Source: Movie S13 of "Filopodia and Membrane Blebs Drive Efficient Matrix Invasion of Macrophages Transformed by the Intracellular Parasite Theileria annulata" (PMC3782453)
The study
The authors use TaH12810 cells, a line of Holstein cattle macrophages infected with the intracellular parasite Theileria annulata, which makes them behave like invasive cancer cells. They embed the cells in three-dimensional gels and film how they change shape and move, and where selected proteins are found.

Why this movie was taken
It belongs to the part on ERM proteins (ezrin, radixin, moesin), which link actin filaments to the plasma membrane. Cells are embedded in matrigel, with no drug treatment stated. Green is ezrin fused to YFP, expressed from a plasmid; brighter means more ezrin-YFP. Single fluorescence panel; the gel and cell outlines are not imaged separately here. Companion movies show the same cell in phase contrast (S11) and lifeact-mCherry for F-actin (S12). Stated interval 60 s; the printed clock runs from 0 to 266 min. The file may contain repeated frames, so follow the clock. Scale bar 10 µm.

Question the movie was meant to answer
Where in the cell is ezrin found as the cell moves through matrigel, and does its distribution change over time?

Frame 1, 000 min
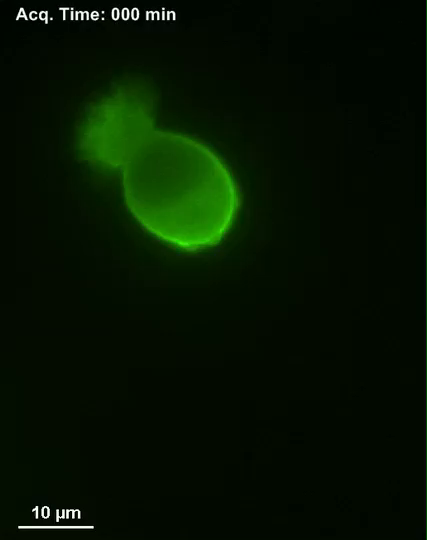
A macrophage transformed by *Theileria annulata* sits in matrigel, where it must deform its own body and the matrix to advance. The parasite lives free in the host cytoplasm and drives host signalling toward proliferation and invasion. Ezrin cycles between a folded, cytosolic form and an open form, stabilised by PIP2 binding and threonine phosphorylation, that ties cortical F-actin to membrane proteins. In other amoeboid or blebbing cells, ERM-rich cortex often marks a stiff, contractile rear, while fresh protrusions start with little ezrin. The movie asks whether ezrin is polarised like this here, and whether its distribution shifts as the cell moves.

At the start, the cell is already asymmetric. An oval body about 15 µm across joins a broad lobe through a narrow neck. Ezrin-YFP lines the body's cortex and is strongest at the pole opposite the lobe, while a sizeable pool remains cytosolic. The ezrin-poor area on the neck side is probably the nucleus. The lobe shows diffuse ezrin without a clear rim, but it is out of focus, so a thin cortical layer could be missed. It is probably a protrusion, which would make the ezrin-rich pole the rear, but one frame cannot establish direction or rule out a neighbouring cell.

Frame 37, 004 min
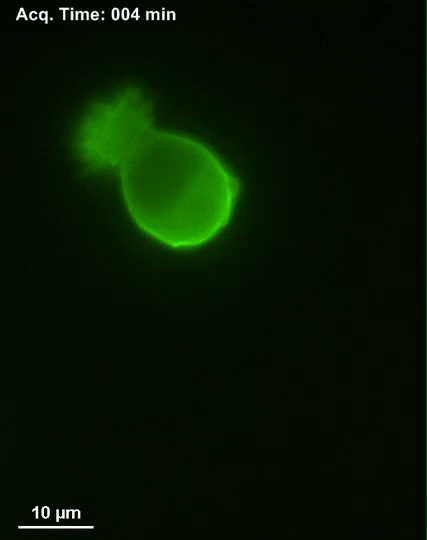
The cell is producing short-lived bulges at its ezrin-rich pole while barely moving through the matrigel. A small bulge appears on the flank at 1 min and is gone by 2 min. Another forms at the pole's tip at 3 min and is lost within about a minute, and by 4 min a new one sits on the flank again. At 3 and 4 min, the bulge holds only dim, diffuse ezrin-YFP, while the bright cortical line continues across its base. This fits blebbing: contractile pressure probably lifts membrane off the cortex and cytosol carrying unanchored ezrin flows in, though small ruffles are possible without a membrane or actin channel here. Strong cortical ezrin therefore does not prevent local detachment, and the pole keeps its enrichment throughout.

The lobe stays joined to the body and its edge looks more ragged, with fine projections, which favours an active protrusion, although focus may contribute. With almost no net displacement, calling the ezrin-rich pole the rear remains a guess.

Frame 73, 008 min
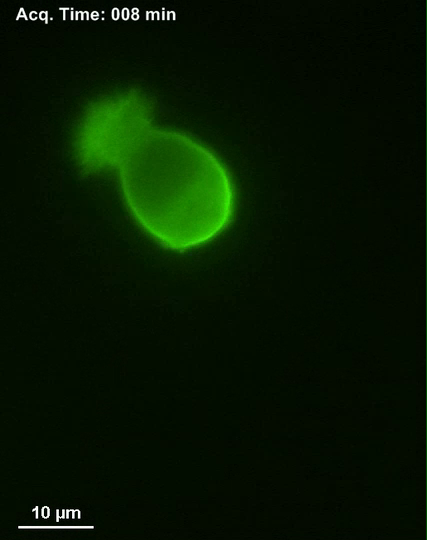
The cell keeps remodelling its ezrin-rich pole without moving through the matrigel. The flank bulge seen at 4 min is gone by 5 min, although a small swelling sits near the tip later in that minute, and the ezrin-YFP rim is then continuous and bright again. At 6 min one small bulge stands on the same flank and another on the opposite flank; both are lost by 7 min, when the rim is slightly uneven at the pole. By 8 min only a slight point remains at the tip. The active site thus shifts around the pole, while the body's neck-side half stays smooth.

Bulging and ezrin enrichment therefore share the same end of the cell. Contractile tension is probably highest there, and repeated cortical repair could help maintain the enrichment: in other blebbing cells, ezrin returns with actin before retraction. Images about 20 seconds apart do not show that step here, because a bulge is often gone by the next one.

The lobe keeps its frayed edge and diffuse ezrin but does not clearly extend, so it may be a stable, anchored protrusion. Ezrin's polarity has not changed, and direction of travel remains unknown.

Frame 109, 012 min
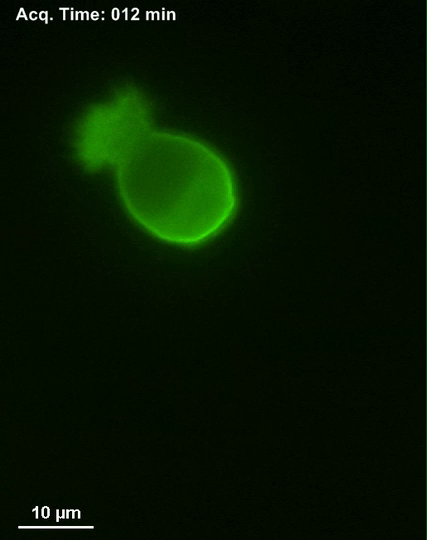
The cell keeps blebbing around its ezrin-rich pole, and its body holds its shape and place instead of advancing. Small swellings appear beside the tip and then on the flank during minute 9. The clearest forms between them at 10 min, holding dim ezrin-YFP outside a bright line at its base, which again fits membrane lifting off an ezrin-bearing cortex. By 11 min it has largely flattened into an angular, bright-edged corner, so the cortex has probably retracted or re-formed there. A point at the tip follows, then a small flank bulge at 12 min. Most bulges change or vanish between images about 20 seconds apart, so many last less than a minute.

The body stays about 17 µm long and 14 µm wide, varying by only about half a micrometre as the pole bulges and flattens. Repeated membrane release therefore does not accumulate into overall rounding or forward movement, as expected if each detachment is small and soon repaired. The lobe's outline becomes more indented without clear extension. Ezrin's polarity persists, and the presumed nucleus stays on the neck side.

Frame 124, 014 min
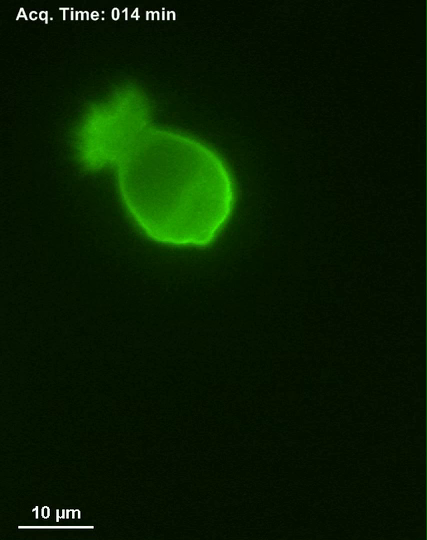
The cell blebs repeatedly from nearly the same patch of flank before a larger bulge appears close to the pole's tip, again without advancing. The flank bump first becomes a small, dim bulge outside the bright ezrin-YFP line late in minute 12. It flattens early in minute 13, and small bulges then re-form at or just beside that site. This repetition suggests a locally weak cortex or membrane attachment, where contractile pressure can break through again after each repair.

By 14 min the flank is nearly smooth, and the new bulge, one to two micrometres wide, already carries ezrin at its edge. It may therefore have begun rebuilding its cortex, although a ruffle or overlapping membrane could look similar. The neighbouring pole margin has become flatter and more angular, consistent with uneven cortical contraction.

The lobe and the presumed nucleus barely change. Ezrin's enrichment stays at the blebbing pole, so local turnover of the cell edge has not altered its overall polarity.

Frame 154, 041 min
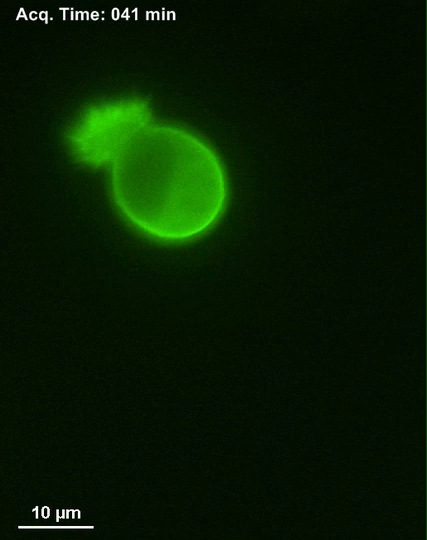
The cell passes from local blebbing to a rounder, smoother state, while ezrin becomes more prominent in the lobe. Blebbing continues at first: a dim bulge sits at the pole's tip at 15 min, another forms on the flank at 16 min, and a small one still stands at the tip at 21 min. The rim is nearly smooth by 31 min and the body is more rounded by 41 min. Contractile tension has probably become more even, or membrane attachment firmer. Images from 16 min onward are five minutes apart, however, so brief blebs could be missed.

The lobe shortens along its upper side, and by 41 min its ezrin-YFP is roughly half as bright again, with fine spikes at its edge. The companion actin recording shows F-actin already concentrated in this lobe and hardly changing, so sharper focus or thickening alone explains the rise poorly; more ezrin has probably joined its actin-rich spikes. The cortical rim stays brightest at the former blebbing pole, with its lead over the sides only slightly reduced, so polarity is largely kept in the body while the lobe gains ezrin. The body shifts only about a micrometre toward the lobe, consistent with slight traction or recoil, not yet migration.

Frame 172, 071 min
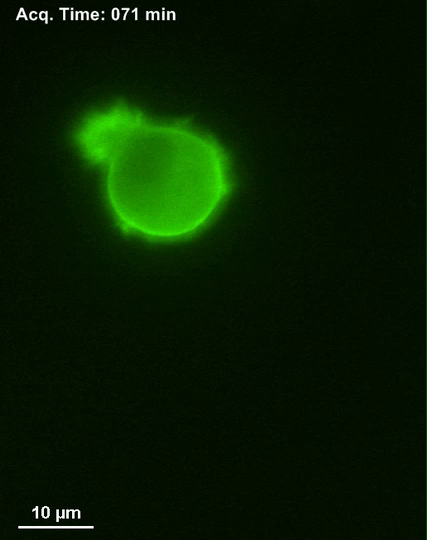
The cell redistributes its surface activity: it draws in part of the lobe while fine, ezrin-bearing projections sprout around the body, still without advancing. The body is smooth until about 51 min, when its margin turns slightly angular. A small tuft appears on the flank facing away from the lobe at 56 min. Similar projections spread along that side toward the lobe by 66 min, and another tuft stands on the opposite flank by 71 min. Unlike the earlier smooth, dim bulges, these are ragged and carry ezrin-YFP beyond the rim. They are probably actin-supported microspikes, microvilli or small ruffles, where ezrin commonly anchors membrane to filaments, though this channel cannot show the actin.

The lobe shrinks gradually and stays ezrin-rich, so its membrane and cytoplasm may be returning to the body; a focus change could contribute. The rim at the old blebbing pole remains bright, but ezrin-bearing protrusions are no longer confined to the lobe. The presumed nucleus becomes less distinct by 71 min, perhaps through slight rotation.

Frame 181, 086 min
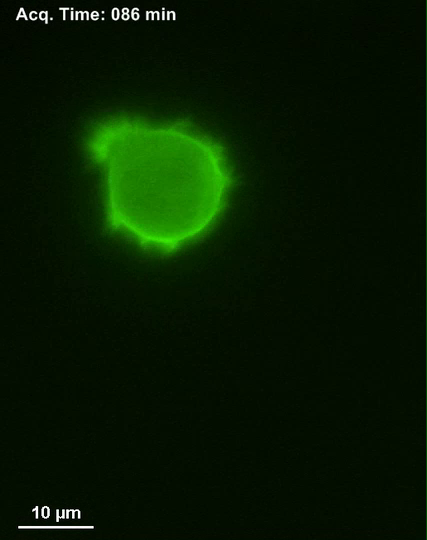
The cell continues to withdraw its lobe while ezrin-bearing projections spread to the old blebbing pole, so its surface becomes ragged around much of the body. The lobe retreats by about 2 µm to a small, frayed cap, and the body shifts away by less than a micrometre. This is more like retraction and rounding than advance, although the lobe may partly leave focus. A spike appears at the pole by 76 min, a pointed projection stands on the nearby flank at 81 min, and bright tufts line the pole by 86 min. Actin assembly, with ezrin tethering the membrane, probably replaces blebbing there.

The presumed nucleus remains visible until 81 min, but at 86 min the interior is nearly uniform. Rotation or a focus change could hide it. Given the rounding, nuclear envelope breakdown at mitotic entry is another possibility, untestable without a DNA marker. Ezrin's peripheral distribution is now less polarised.

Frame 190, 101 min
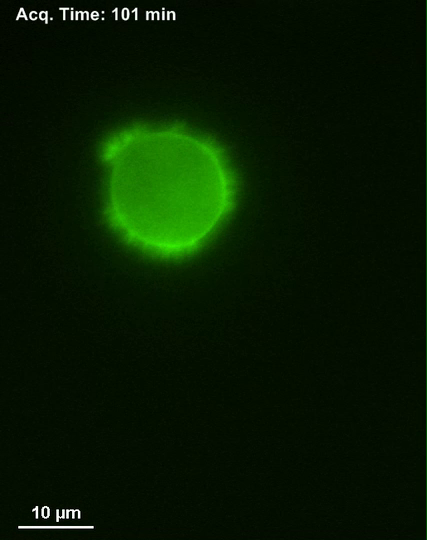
The cell rounds into a near-sphere and spreads its ezrin-bearing projections almost all the way around, having largely given up the lobe. The lobe retreats fastest by 91 min and is only a small tuft against the body by 101 min. The pointed corner on the flank persists at 91 min and is smoothed out by 96 min. Separate tufts give way to a finer, denser fringe, probably microvilli or short retraction fibres in which ezrin holds membrane to actin. The body, still about 15 µm across, shifts less than a micrometre away from the lobe, so this is rounding, not migration.

The interior shows no distinct nuclear shadow. It stays as bright as before on the lobe side and becomes slightly brighter toward the old blebbing pole, a far shallower gradient than when the presumed nucleus was visible. Cytosolic ezrin-YFP could be filling former nuclear space, or the rounder cell may simply be thicker in the light path. Persistent rounding makes mitotic entry more plausible, but only a later cleavage would confirm it. The old blebbing pole keeps a slightly brighter rim, so polarity is weak but not lost.

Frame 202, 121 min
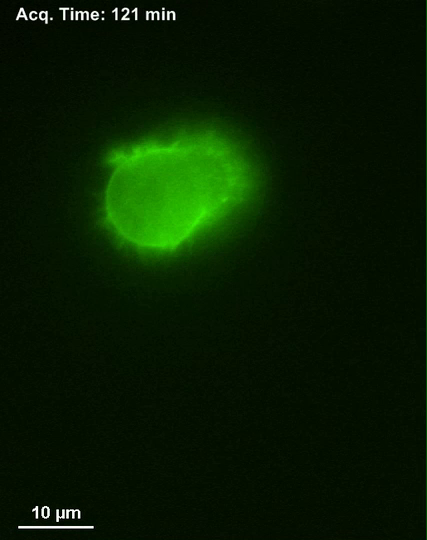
The cell holds its rounded, fringed state until 116 min, then abruptly breaks symmetry by 121 min. It lengthens from about 15 to 20 µm and narrows, along an axis roughly across the old lobe-to-blebbing-pole line. Its two long sides flatten. The one at the old blebbing pole carries a bright ezrin-YFP line, while the newly extended end is diffuse, with ezrin specks and a frayed fringe.

About 20 minutes as a sphere followed by change within one five-minute step fits anaphase elongation: spindle poles separate, and cortical tension rises at the equator while the ends relax. The flattened sides could then be the start of a furrow, but no clear constriction is visible. The main alternative is a new broad protrusion, with contraction of the flank behind it pushing cytoplasm forward. The extended end is partly out of focus, so its thin or weak cortical ezrin may be only apparent. Pinching into two would settle it.

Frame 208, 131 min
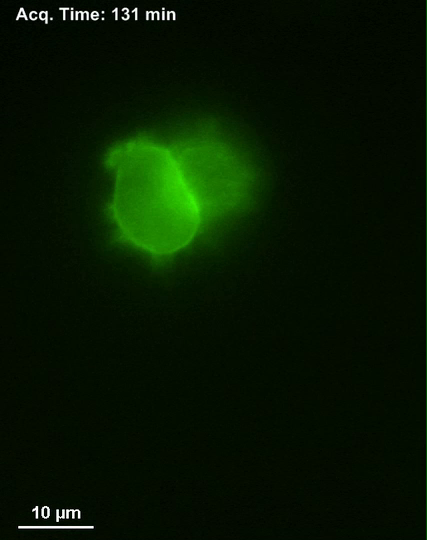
The cell divides: within five minutes the elongated body becomes two lobes, and by 131 min a sharp ezrin-bearing boundary separates them across the former long axis. This strongly supports anaphase elongation followed by cytokinesis and makes the broad-protrusion alternative unlikely. It also makes nuclear envelope breakdown the better explanation for the lost nuclear shadow. An actomyosin ring probably drove the ingression, but neither the ring nor final abscission can be seen here.

At 126 min, a broad ezrin-bright band lies between the presumptive daughters. By 131 min it has sharpened into the brightest margin of the in-focus daughter, about 11 by 14 µm and flattened along its sister. Ezrin may be anchoring new furrow membrane to actin, as ERM proteins do in other dividing cells, although overlap of the tilted daughters could add brightness. The sister is dimmer and out of focus, so unequal ezrin inheritance cannot be inferred. Tufts persist on the outer surface. In other work, *Theileria* schizonts bind the host spindle to reach both daughters; the parasite is unlabelled here.

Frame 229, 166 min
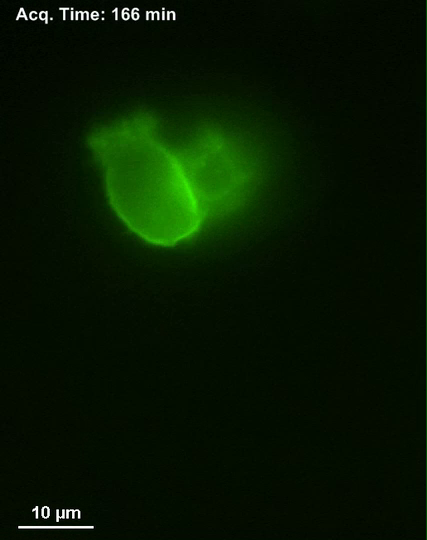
The in-focus daughter first rounds up after division, then re-polarises. Its flattened, sister-facing side bulges outward until the cell is nearly circular at 156 min, and the broad ezrin-YFP brightness there fades into a more even rim. This suggests the furrow cortex is relaxing, although less overlap between the daughters could contribute. Tufts persist, and those on the lower flank lengthen.

By 166 min the daughter has elongated and pushed out a broad, ragged lobe, about 3 µm beyond its former edge, where tufts had persisted since division. The lobe holds diffuse ezrin without a clear rim, whereas the opposite end has lost its tufts and carries a smooth, bright cortical line, also strong beside the sister. That end shifts only about 1 µm toward the lobe, so this is protrusion with slight translocation at most. Actin assembly probably drives the lobe, while ezrin anchors a contractile rear. This resembles the mother's starting layout, though defocus could hide ezrin in the lobe.

The sister becomes angular and shows a dim, round interior area, possibly a re-formed nucleus.

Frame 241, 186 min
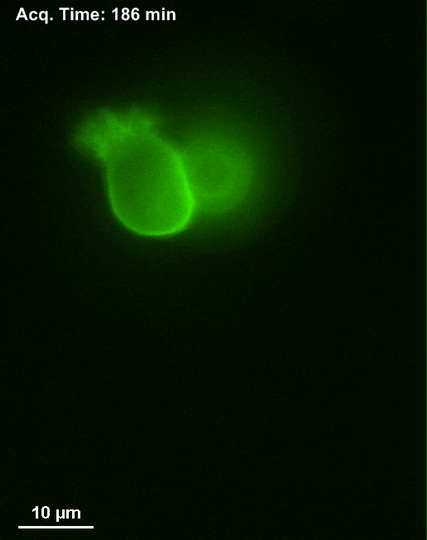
The in-focus daughter consolidates its new front-rear polarity: it builds up the ragged lobe while the ezrin-rich rear draws in. At 171 min the rear forms a sharp corner with a small, dim bulge outside the bright ezrin-YFP line, possibly a bleb like the mother's. The corner blunts by 176 min and is a smooth, rounded rim by 186 min, pulled about 1 µm toward the lobe. Contraction of an ezrin-anchored cortex probably drives this, although rounding or slight rotation could contribute.

The lobe spreads sideways by about 2 µm, becomes frayed and joins the body through a narrower neck. Its ezrin-YFP brightens without forming a continuous rim, so ezrin is present at the front too, perhaps in actin-rich ruffles. The ezrin-poor area just behind the lobe is probably the nucleus. With front extension and rear retraction both small, this is still polarisation more than migration.

The sister loses its angular outline and rounds up, but defocus hides its cortex.

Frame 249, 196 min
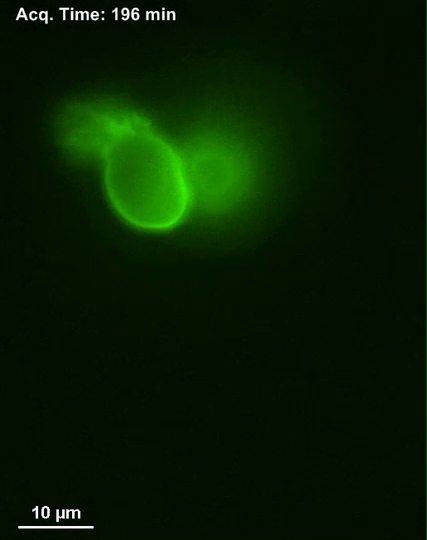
The in-focus daughter extends its front farther while its ezrin-rich rear follows, the first sign of modest advance rather than polarisation alone. By 196 min the lobe reaches about 2–3 µm farther out, on the side away from the sister, and its sister-facing part draws in, so protrusion is being redirected. The far part of the lobe blurs, so it probably extends out of the focal plane; its thin, diffuse ezrin-YFP therefore cannot be read as loss from the leading edge. At the lobe's base, ezrin gathers in bright, ragged patches, probably actin-rich ruffles or membrane folds, although a focus shift may have sharpened them.

The rear moves roughly 1 µm toward the lobe. It turns angular beside the sister at 191 min, then smooths by 196 min, consistent with uneven contraction followed by cortical relaxation. Its rim stays brightest at the rear and along the sister, so ezrin's polarity persists despite the accumulation near the front. The sister stays rounded and out of focus.

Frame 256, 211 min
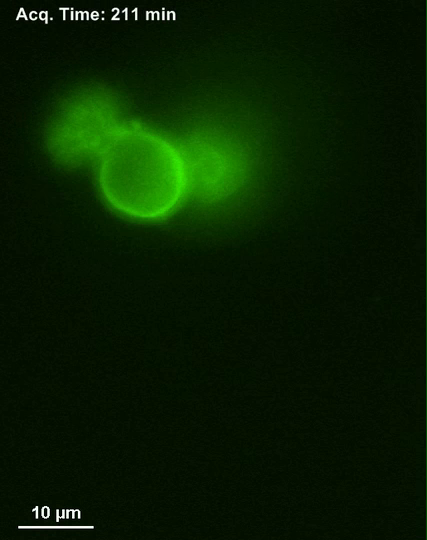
The in-focus daughter shifts from a stretched shape toward two rounded compartments, as its ezrin-rich rear shortens and its front lobe fills out. The rear moves about 1.5 µm toward the lobe, so the body goes from an oval about 13 µm long to a near-circle of about 11 µm, mostly by 206 min. The lobe becomes rounder and reaches about 1 µm farther, still joined through a narrow neck. Rear cortical contraction is probably pushing cytoplasm forward, with the neck perhaps held by matrix. The presumed nucleus stays behind it, so the bulkiest part has not passed through.

Ezrin-bearing ruffles at the lobe's base dwindle to a few small tufts. The lobe's ezrin-YFP becomes brighter and mottled without a clear rim, though focus contributes. The rear and sister-facing rim remain strongest, so polarity persists. The sister also shifts slightly. Marks in the gel stay still in the companion phase-contrast recording, where the sister extends its own protrusion away from this daughter, so both cells are probably moving rather than being carried by the matrix. The sister's dim ring-like interior could outline a nucleus, but defocus prevents identification.

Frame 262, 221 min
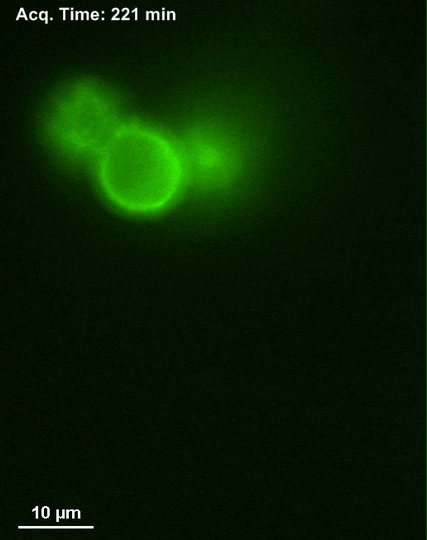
The in-focus daughter holds its two-compartment shape instead of continuing to advance, and its front lobe rounds into a more distinct compartment. By 216 min the lobe is nearly circular and has a dim centre ringed by brighter ezrin-YFP, still visible more faintly at 221 min. The companion actin recording shows a similar dim core, so this is probably the lobe's cytoplasmic interior surrounded by an actin- and ezrin-rich edge. The nucleus has probably not entered it: the lobe-facing side of the body is still darker than the rear, and phase contrast shows nucleus-like texture there.

The body stays about 11 µm across and shifts only about half a micrometre toward the lobe, so rear contraction has probably nearly balanced resistance at the neck, where the nucleus may be the limiting load. A bright ezrin patch at the neck at 216 min fades by 221 min, as do the last tufts, perhaps because ruffling subsides or they leave focus. The rear and sister-facing rim remain strongest, so polarity persists. The sister's ring gives way to a compact bright spot, possibly an ezrin-rich fold, but defocus prevents identification.

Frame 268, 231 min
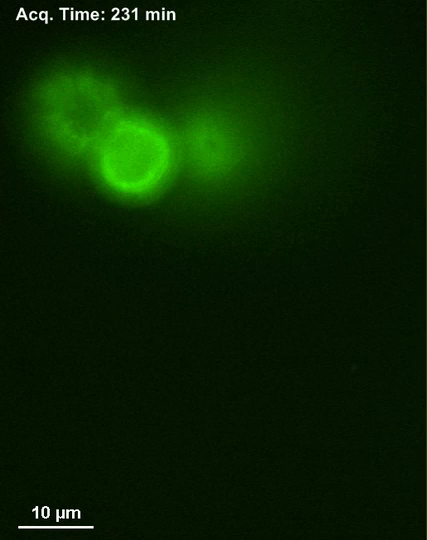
The in-focus daughter appears to be moving its contents from the ezrin-rich rear into the front lobe. Little changes by 226 min, but by 231 min the body shrinks from about 11 to 9–10 µm while the lobe widens by roughly 2 µm. Contraction of the rear cortex probably drives cytoplasm through the neck. The body's darker lobe-facing area disappears in this step, just as the lobe's dim centre becomes larger and clearer within a ragged ring of ezrin-YFP. The nucleus is therefore probably passing through the neck now, although a core poor in cortical ezrin, or a vacuole, would also look dim.

The rear edge moves about 2.5 µm toward the lobe. The sister also shifts by about a micrometre, but marks in the gel stay still in the companion phase-contrast recording, so each cell is moving on its own. The body's rim is thicker, with a halo outside it, and the sister's bright spot disappears, so the cells have probably shifted somewhat in depth, which may also brighten the body's interior. Phase contrast shows the rear compartment smaller too, so its shrinkage is real. Cortical ezrin remains strongest at the rear, although the rim is more even, so polarity persists as the cell reshapes.

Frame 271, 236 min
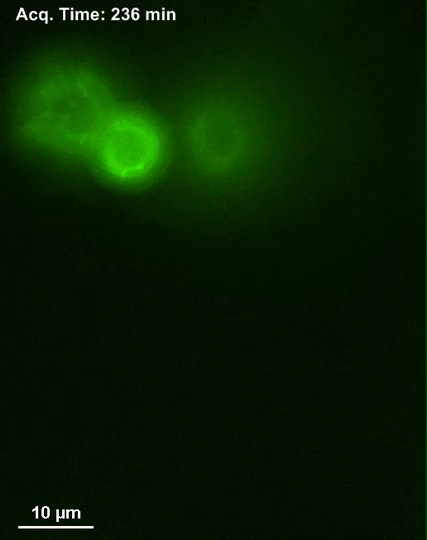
The in-focus daughter keeps emptying its ezrin-rich rear into the front, now with clearer advance. The rear compartment shrinks from about 9–10 to 8 µm and its back edge moves nearly 2 µm, while the lobe reaches roughly 1.5 µm farther and becomes broad and angular, with a less pinched neck. The gap to the sister widens as the two cells separate, and the companion phase-contrast recording shows the gel itself staying still and the rear compartment equally small. The advance is therefore active movement, probably with contraction of the rear cortex pushing cytoplasm forward. The thick halo and the sister's hazier ring suggest that the cells are also shifting in depth.

Ezrin-YFP gathers into a short, bright, kinked line at the rear margin. This could be cortex and membrane folding as the rear contracts, much like a uropod in other amoeboid cells, and it sharpens the polarity. Thin ezrin streaks also appear in the lobe, probably ruffles or folds. The lobe's dim centre is less distinct, so nuclear passage remains unproven.

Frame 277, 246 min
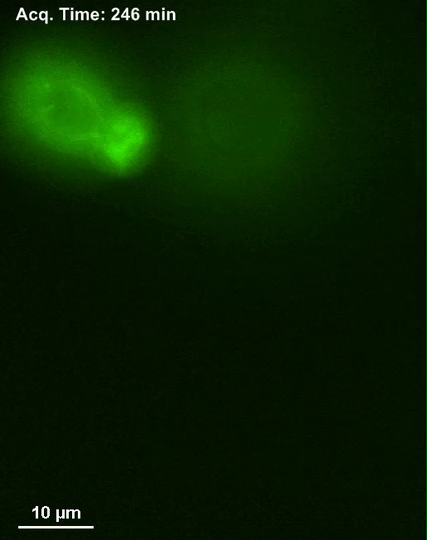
The in-focus daughter has shifted most of its bulk into its former front lobe, and the ezrin-rich rear collapses into a small tail. The rear shrinks from about 8 to 6 µm and its back edge moves roughly 1.5 µm forward, in both five-minute steps. At 241 min it is still a ring, thickened with ezrin-YFP at one corner; by 246 min the hollow centre is gone, leaving a compact, bright, creased knob. Cortex and membrane are probably crumpling together as contraction empties the compartment, which strengthens the uropod-like interpretation. Concentration into less area could brighten ezrin without new recruitment.

The lobe loses its angular outline and becomes an oval cell body, joined to the knob by fine ezrin streaks, perhaps folds running through the neck. Its dim centre is clear again, bordered by a thin ezrin arc, making nuclear passage more likely. The sister blurs almost completely. In the companion phase-contrast recording, gel marks stay sharp while the sister draws away out of the plane and the rear shrinks to a similarly small knob. The separation and the rear's collapse are therefore real, rather than products of a focus change.

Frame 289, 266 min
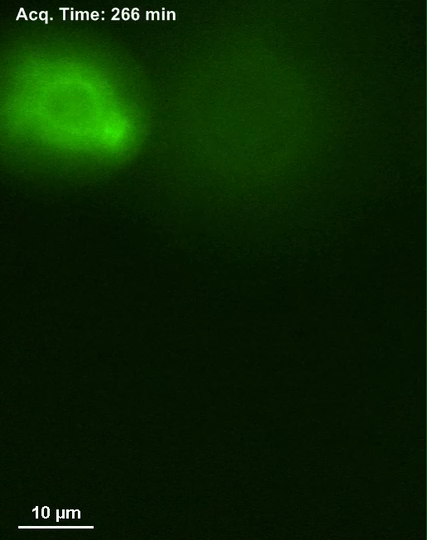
The in-focus daughter has nearly finished drawing its rear into the main body, leaving ezrin concentrated in a small cap at the trailing end. The knob shrinks from about 6 to 4 µm and its bright back edge moves 2–3 µm forward, mostly by 256 min. The neck and its ezrin streaks are no longer resolved, so the cell looks like a single tapering body. The companion phase-contrast recording still shows a knob about 3 µm wide behind a shallow notch, so merging is close but incomplete. Contraction probably drives this uropod-like retraction, with some membrane and ezrin returned to the body. The broad halo and loss of fine texture indicate that the cell lies partly out of focus.

The dim, round centre, about 6 µm wide, becomes more evenly ringed by ezrin-YFP and barely moves while the rear catches up. This favours a nucleus already past the neck, but a vacuole is not excluded. The front's glow reaches the field edge, so further advance is hard to judge. Overall, ezrin polarity weakened as the mother rounded for division, then returned in this daughter at the rear that it retracted.

